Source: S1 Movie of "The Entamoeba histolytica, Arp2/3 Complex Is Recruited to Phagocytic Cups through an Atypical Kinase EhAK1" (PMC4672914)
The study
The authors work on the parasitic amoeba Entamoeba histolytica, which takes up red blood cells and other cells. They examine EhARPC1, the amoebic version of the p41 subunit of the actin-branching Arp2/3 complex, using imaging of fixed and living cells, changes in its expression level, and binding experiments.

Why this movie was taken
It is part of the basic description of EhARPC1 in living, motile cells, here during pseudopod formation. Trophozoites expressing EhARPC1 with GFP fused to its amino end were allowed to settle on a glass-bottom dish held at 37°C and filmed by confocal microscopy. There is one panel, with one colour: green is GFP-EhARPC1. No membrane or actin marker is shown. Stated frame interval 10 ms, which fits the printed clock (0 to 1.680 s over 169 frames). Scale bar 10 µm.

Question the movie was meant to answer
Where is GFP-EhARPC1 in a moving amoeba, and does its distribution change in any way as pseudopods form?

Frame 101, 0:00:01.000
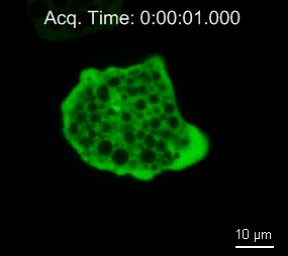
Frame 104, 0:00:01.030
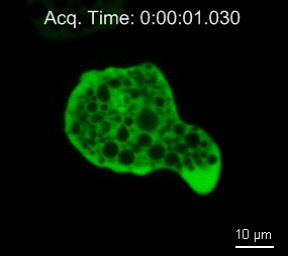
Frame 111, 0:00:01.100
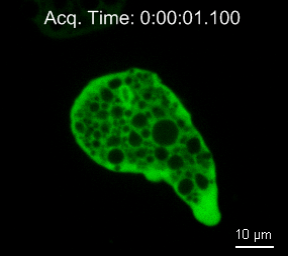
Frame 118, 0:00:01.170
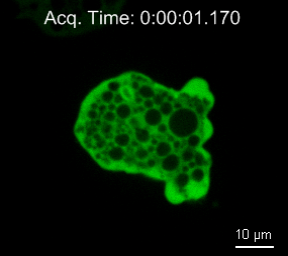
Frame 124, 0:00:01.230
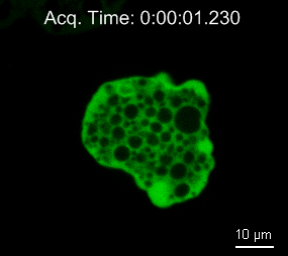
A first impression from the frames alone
The ring-like EhARPC1 structure stays almost fixed in the field while the cell edge and nearby vacuoles move past it. The bright outline with a cytosol-level interior is traceable through the sampled frames. By eye, from frame 111 to 130 it shifts by no more than about 2 µm. Over the same period the cell abandons one pseudopod, the trailing edge draws in by about 4 µm, a vacuole just below the ring appears to slide about 4 µm, and the large vacuole moves about 5 µm. A structure drifting in the cytoplasm should travel with its neighbours. Near-stationarity suggests attachment to the substrate or to stationary cortex, for example a ventral, ring-shaped actin or adhesion assembly carrying Arp2/3. It also offers another reading of note 17: the edge and a new lobe may have come to the ring, rather than the ring being drawn to the lobe. A fold in stationary surface membrane remains possible, and vacuole identity between sampled frames is not certain.

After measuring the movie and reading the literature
Arp2/3 ring moves, then lingers inside amoeba
In one amoeba, a single bright-edged Arp2/3 structure first moved several micrometres through the dish field and then lingered nearly in place for about 20 frames while its outline turned, which slow internal flow can explain about as well as attachment, so there is no good case that it is stuck to the glass.

This is one ring in one cell of one movie. Two tests the claim needs cannot be run: there is no z-stack to say whether the ring lies against the glass, and no second colour to say what it is. A third, whether it moves with the cytoplasm or stays fixed, was run with ordinary vacuoles as controls and did not decide for frames 110-130.

The structure is real. It starts as an interior bright spot at frames 99-102, opens into an oval outline by about 106 and dissolves into the rear cortex and a new lobe after about 130. Its rim is about 1.6 times the nearby cytosol and its centre is at least cytosol-bright, much brighter than even the smallest vacuole lumens.

The first reader's numbers for 110-130 hold. The ring shifts less than 1 µm in each ten-frame window, while a vacuole just below slides about 4.8 µm and the large vacuole 5.4 µm. This slowness is unusual: only 1 of 20 vacuoles moved as little over 110-120, and 1 of 19 over 118-126.

The step from there to attachment is weak. Between frames 100 and 110 the ring itself travelled 3.7-3.9 µm; over 104-110 being carried by the surrounding flow predicts its place twice as well as being fixed. When it slowed, local flow had slowed too: over 110-118 the flow prediction misses by 0.20 µm, better than for 25 of 26 control vacuoles. Cytoplasm here is shearing, so neighbours do not move alike: those on the cortex side moved 0.4-0.9 µm, those below 1.7-2.4 µm. Its outline turned from nearly vertical to nearly horizontal, in the sense of the flow but further than the flow predicts.

Some measurements go the other way. Over 118-126 and 120-130 a fixed position is nominally closer than flow (0.83 vs 1.47 and 0.95 vs 1.33 µm). But 7 of 19 and 9 of 21 ordinary vacuoles miss the flow prediction at least as badly, so this neither shows nor excludes holding by the rear cortex. Attachment to glass beginning at about frame 110 is also not excluded.

No such ring was seen in the two other GFP-EhARPC1 movies (0 of 2, by eye). The source text passages and Figs 1-4 and S2 do not report it. Published work describes actin-coated 5 x 3 µm macropinosomes, rotating flow with a no-slip cortex and ventral Arp3 rings.

Verdict: seen, a transient internal Arp2/3-rich ring that moves and then lingers. Untested, why it lingers and what it is. Substrate attachment is not supported; slow flow near the rear cortex is the simplest account, at about 60%.

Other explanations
1. Substrate attachment (ventral ring, adhesion, podosome-like): about 12%. For: near-zero net shift in 110-130, slow tail; ventral Arp3 rings exist in this species (PMC11302856). Against: travels 2-4 µm just before, outline turns in place. It could have attached at about 110; height untested.
2. Attachment to, or a fold of, the rear cortex or surface membrane, mainly from about 118: about 25%. For: 1 of 19 vacuoles as slow in 118-126; fixed nominally closer than flow after 118; ends in cortex and lobe. Against: starts as an interior spot several µm from the edge; 7 of 19 and 9 of 21 ordinary vacuoles miss the flow prediction as badly.
3. Tracking, focus or display artefact accounting for the stationarity: about 3%. Ring obvious in raw frames, but a change of focal plane could mimic its opening, turning and loss; identity uncertain after about 126.
Identity (separate from motion): actin-coated macropinosome fits in size but the interior (114 or more) is well above even the smallest vacuole lumens (median 55), which counts against an in-focus fluid vesicle. Nucleus not excluded (cytosol-level interior), though it opens and disappears within about 30 frames.
'Edge came to the ring' : fits the displacements but does not need an anchor.

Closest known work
Nearest: PMC5986921 (opened): live actin in E. histolytica; macropinosomes 5 x 3 µm, actin-coated, moving through cytoplasm until the coat leaves; Arp2/3 implicated. Same: size, bright coat, transience. Differs: Arp2/3 subunit imaged live, interior not dark, no cup seen at origin, slow phase. What is left as new is one unexplained example only.
PMC5569094 (opened): rotational flow, vortices, no-slip cortex, passive drag of organelles. Differs: no Arp2/3 ring.
PMC11302856 (opened): Arp3-containing adhesion plates and podosome-like rings, ventral by z-stack. Differs: here height unknown and outline moves and turns.
PMC4672914 (source, opened in passages): pseudopods and phagocytic cups.
PMC4346268 (search result in a check, not opened): Rab21 and fibronectin-induced adhesion structures.

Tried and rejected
Template tracking: biased to zero, set aside; first vacuole detector there gave no tracks and was replaced in a check. Scan in a check gave no output. Automatic ring search: top S1 hits were not the known ring and S2/S3 hits were the scale-bar label, so it failed its positive control and is not used. Bright-ridge centroid is pulled to the cortex after 120. Automatic vacuole tracks can swap identity, which inflates control errors in a check. My first draft read the 1.3-1.9 µm flow mismatch as a sign of anchoring and the 110-120 match as strong evidence for carriage; with control vacuoles neither is decisive. S4 and S5 not opened: captions give no GFP probe.

